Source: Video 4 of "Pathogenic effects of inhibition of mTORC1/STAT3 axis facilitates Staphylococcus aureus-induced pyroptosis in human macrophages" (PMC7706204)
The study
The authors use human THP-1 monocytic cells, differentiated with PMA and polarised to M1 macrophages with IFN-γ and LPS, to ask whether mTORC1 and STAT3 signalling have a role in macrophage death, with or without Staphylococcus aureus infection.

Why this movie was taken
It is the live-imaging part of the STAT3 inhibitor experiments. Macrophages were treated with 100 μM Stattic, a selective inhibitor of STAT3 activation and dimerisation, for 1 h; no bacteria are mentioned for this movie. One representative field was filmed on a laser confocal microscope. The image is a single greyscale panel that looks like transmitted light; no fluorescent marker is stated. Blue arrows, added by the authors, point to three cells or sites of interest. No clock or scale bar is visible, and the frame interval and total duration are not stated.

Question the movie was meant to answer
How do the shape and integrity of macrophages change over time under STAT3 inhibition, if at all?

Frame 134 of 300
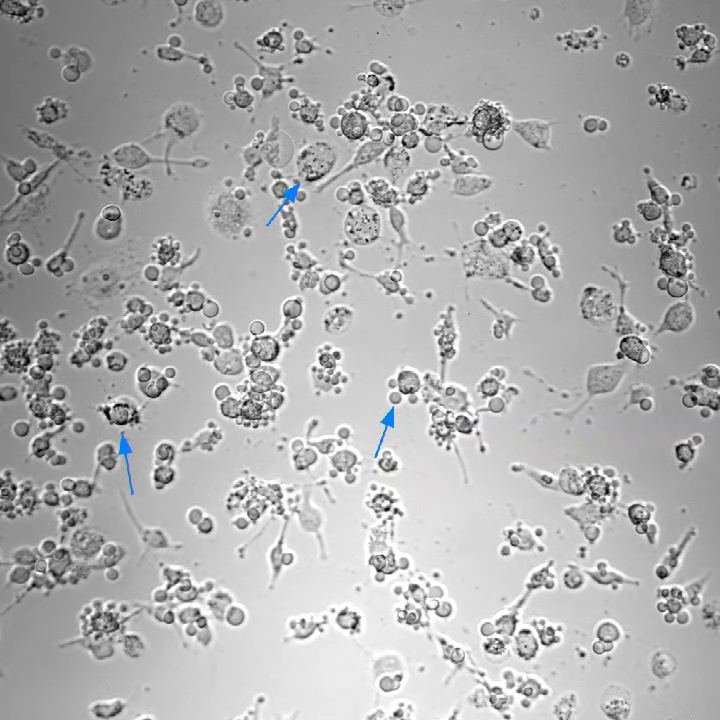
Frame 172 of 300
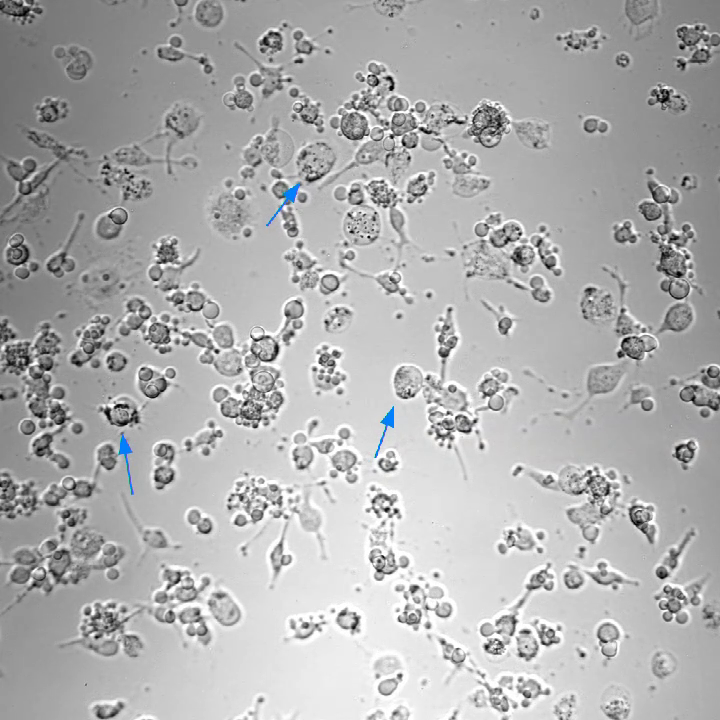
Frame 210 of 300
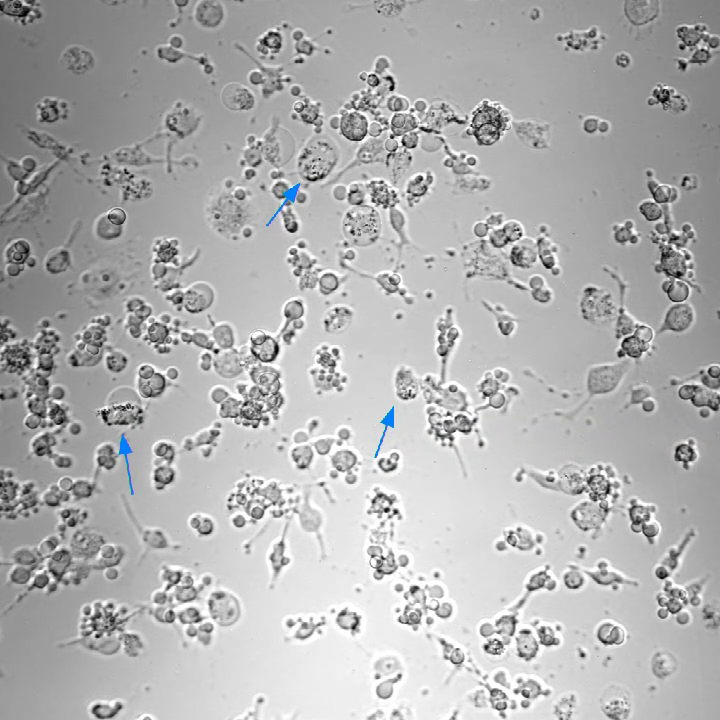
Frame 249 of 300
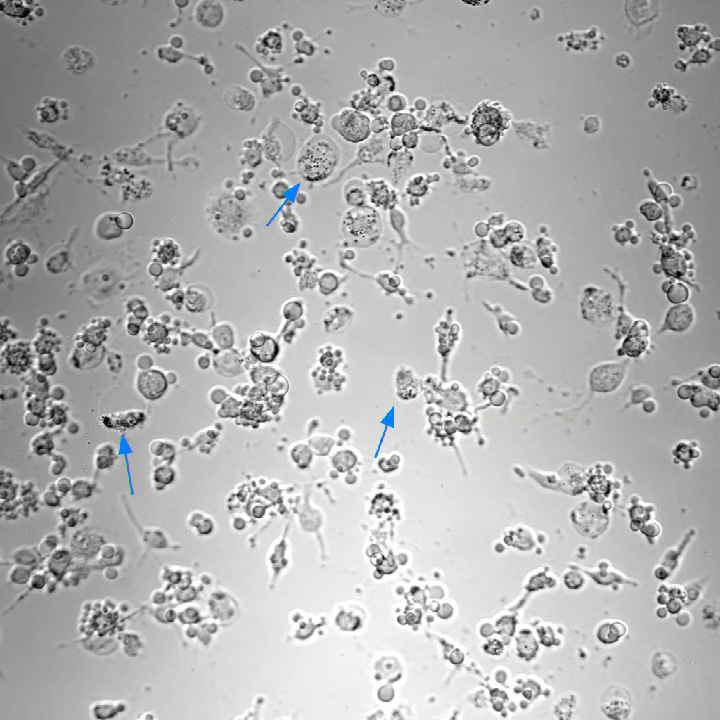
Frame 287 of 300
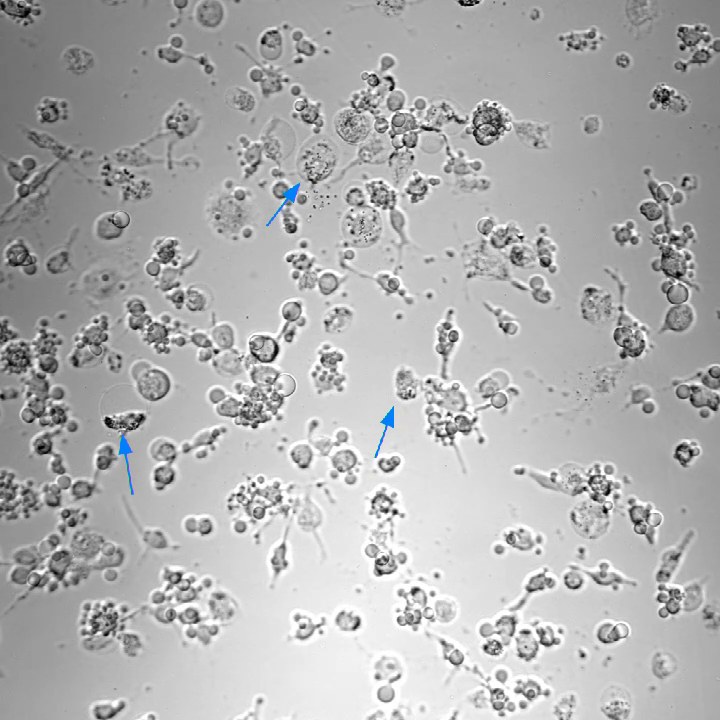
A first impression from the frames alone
A macrophage lifts its membrane into a nearly invisible dome that persists instead of collapsing. Seen: a thin cap rises slowly from about 134. The body broadens by 205, a large dome stands over it by 210-213, and a faint, smooth envelope of similar size is still there at 299. Other swollen cells collapse in one or a few frames. The dome's interior has almost the contrast of the medium. Inference: soluble protein has been diluted or lost while the envelope stays mechanically continuous, so leakage and final rupture look like separate events. From other work, macrophages lacking NINJ1 stay ballooned after pyroptotic permeabilisation, so low local NINJ1 activity is one possible explanation. The movie does not test it.

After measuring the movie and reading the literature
Dying macrophage becomes a lasting clear bubble
In a dish treated with the drug Stattic, one dying immune cell suddenly shows a clear, nearly invisible bubble that widens and keeps its outline to the end of the film, much like ballooning already known from studies of macrophage death.

First, what cannot be tested here: there is no membrane dye, permeability dye, NINJ1 test or untreated movie. An improvised test of whether the envelope is closed gave a mixed answer.

The arrowed macrophage at left does end as a clear dome above a compact granular remnant, still present in the last frame. The reader's timing needs correction. A thin cap grows slowly from about frame 117 to 193, but the clear dome is not its smooth continuation. At 196-199 a round inclusion disappears and the body broadens. Between 207 and 209, one step between distinct images, the clear dome appears and the body starts to retract. The file repeats frames, about 122 distinct images in 300; drift is under one pixel.

The dome is not static. Its fitted radius goes from 18.7 px at 209 to 24.2 at 240 and 25.4 at 300, with one value of 26.6, while the rim fades about threefold. Five of 14 fits failed. The circle's centre also moves down, so volume is not measured. The interior matches the medium from frame 217, within a background error of 1.3-8.3 grey levels.

A neighbour bursts at about frame 219-220 and sheds specks. A strict mask finds 1 inside the dome against 52 outside at 219-240. A looser mask finds 35 against 45, and about ten of those inside are not clearly on the body edge or neighbour. Early exclusion is therefore not shown. At 241-270 the loose mask gives 6 against 40, all six beside the neighbour. None of this bears on proteins.

The best account is terminal ballooning: the envelope separates from the remnant, clears, widens and levels off without visible collapse. Whether protein leaked or was diluted cannot be told, so leakage and rupture as separate events are compatible but not shown. Gasdermin pyroptosis is not shown in this cell either: Stattic kills STAT3-null cells too.

The behaviour is not unique to it. By eye, one other dome in this field lasts, though slightly grey, and one in the other Stattic movie lasts from frame 80 to 325 while fading. Two rapamycin cells hold granular balloons, one ragged by the end. I did not count all dying cells.

The paper mentions large bubbles in this very video and arrows them in Fig. 6f; passages read do not describe the step or persistence. The nearest work shows lasting balloons in macrophages, including human ones, given glycine or lacking NINJ1, and death separable from lysis. What is left as new is the detailed timing of one cell. A membrane dye with graded dextrans would settle what it is.

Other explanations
1. Ordinary osmotic bleb diluted by water and ions, not leaky to protein, with organelles held back in the body. For: slow cap first, outline still widening after clearing, the dome near (290,145) keeps slight grey. Against: interior matches medium, though strong dilution could give that. About 35%; overlaps with the main account. 
2. Release or fusion of the large round inclusion supplies membrane or fluid. For: it vanishes at 196-199, about four or five distinct images before the dome. Against: delay; 1 cell only. About 15%. 
3. Open or torn ghost standing in medium. For: faint rim; about ten early specks lie within the dome outline under the loose mask, though they could be above or below it. Against: circular rim, further widening, no specks clear of the neighbour in frames 241-270. About 15%. 
4. Focus, stage or duplicate-frame artefact. Against: drift under 1 px, neighbours unchanged, dome present in every later image viewed. Under 3%. 
5. A floating bubble over the cell. Against: rim stays on the body from 209 to 300 and the body retracts in the same step. Under 3%.

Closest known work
Nearest, PMC9754625 (opened, passages): pyroptotic mouse and human macrophages given glycine or lacking NINJ1 keep a ballooned membrane. Same: lasting balloon, human macrophages. Differs: protection was imposed and a membrane dye used; none is stated here. 
PMC5682879 (opened, passages): death and permeability separate from lysis in single pyroptotic mouse macrophages; lysis may not occur in all cases. Same: the separation the reader proposes. Differs: fluorescent markers and another trigger. 
PMC6294780 (opened, passages): balloon-like protrusions with loss of membrane integrity; volume contracts after lysis. Differs: here the dome outline widens after optical clearing. 
PMC7948742 (opened, passages): Stattic kills STAT3-null cells; bears on cause. 
PMC8547626 and PMC11433784: search hits, not opened. 
Left as new: only the detailed timing of 1 cell, namely one-step clearing followed by widening with no stated lysis blocker.

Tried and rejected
- First crops cut off the dome and were replaced. 
- First circle fit gave unstable radii (23-28.5 px at 261-273); replaced by radial peaks with an algebraic fit, whose 5 failed fits of 14 are discarded. 
- Raw inside-minus-outside of +3 to +5 was uneven lighting; it vanished after a plane fit. 
- Speck exclusion as a firm result: withdrawn, because the strict mask leaves out left and lower dome area where the loose mask has about ten early events. 
- "This dome persists while others collapse" as a unique contrast: rejected, as another dome here and one in MOESM9 persist. 
- One slow lift from 134: rejected by the kymograph.

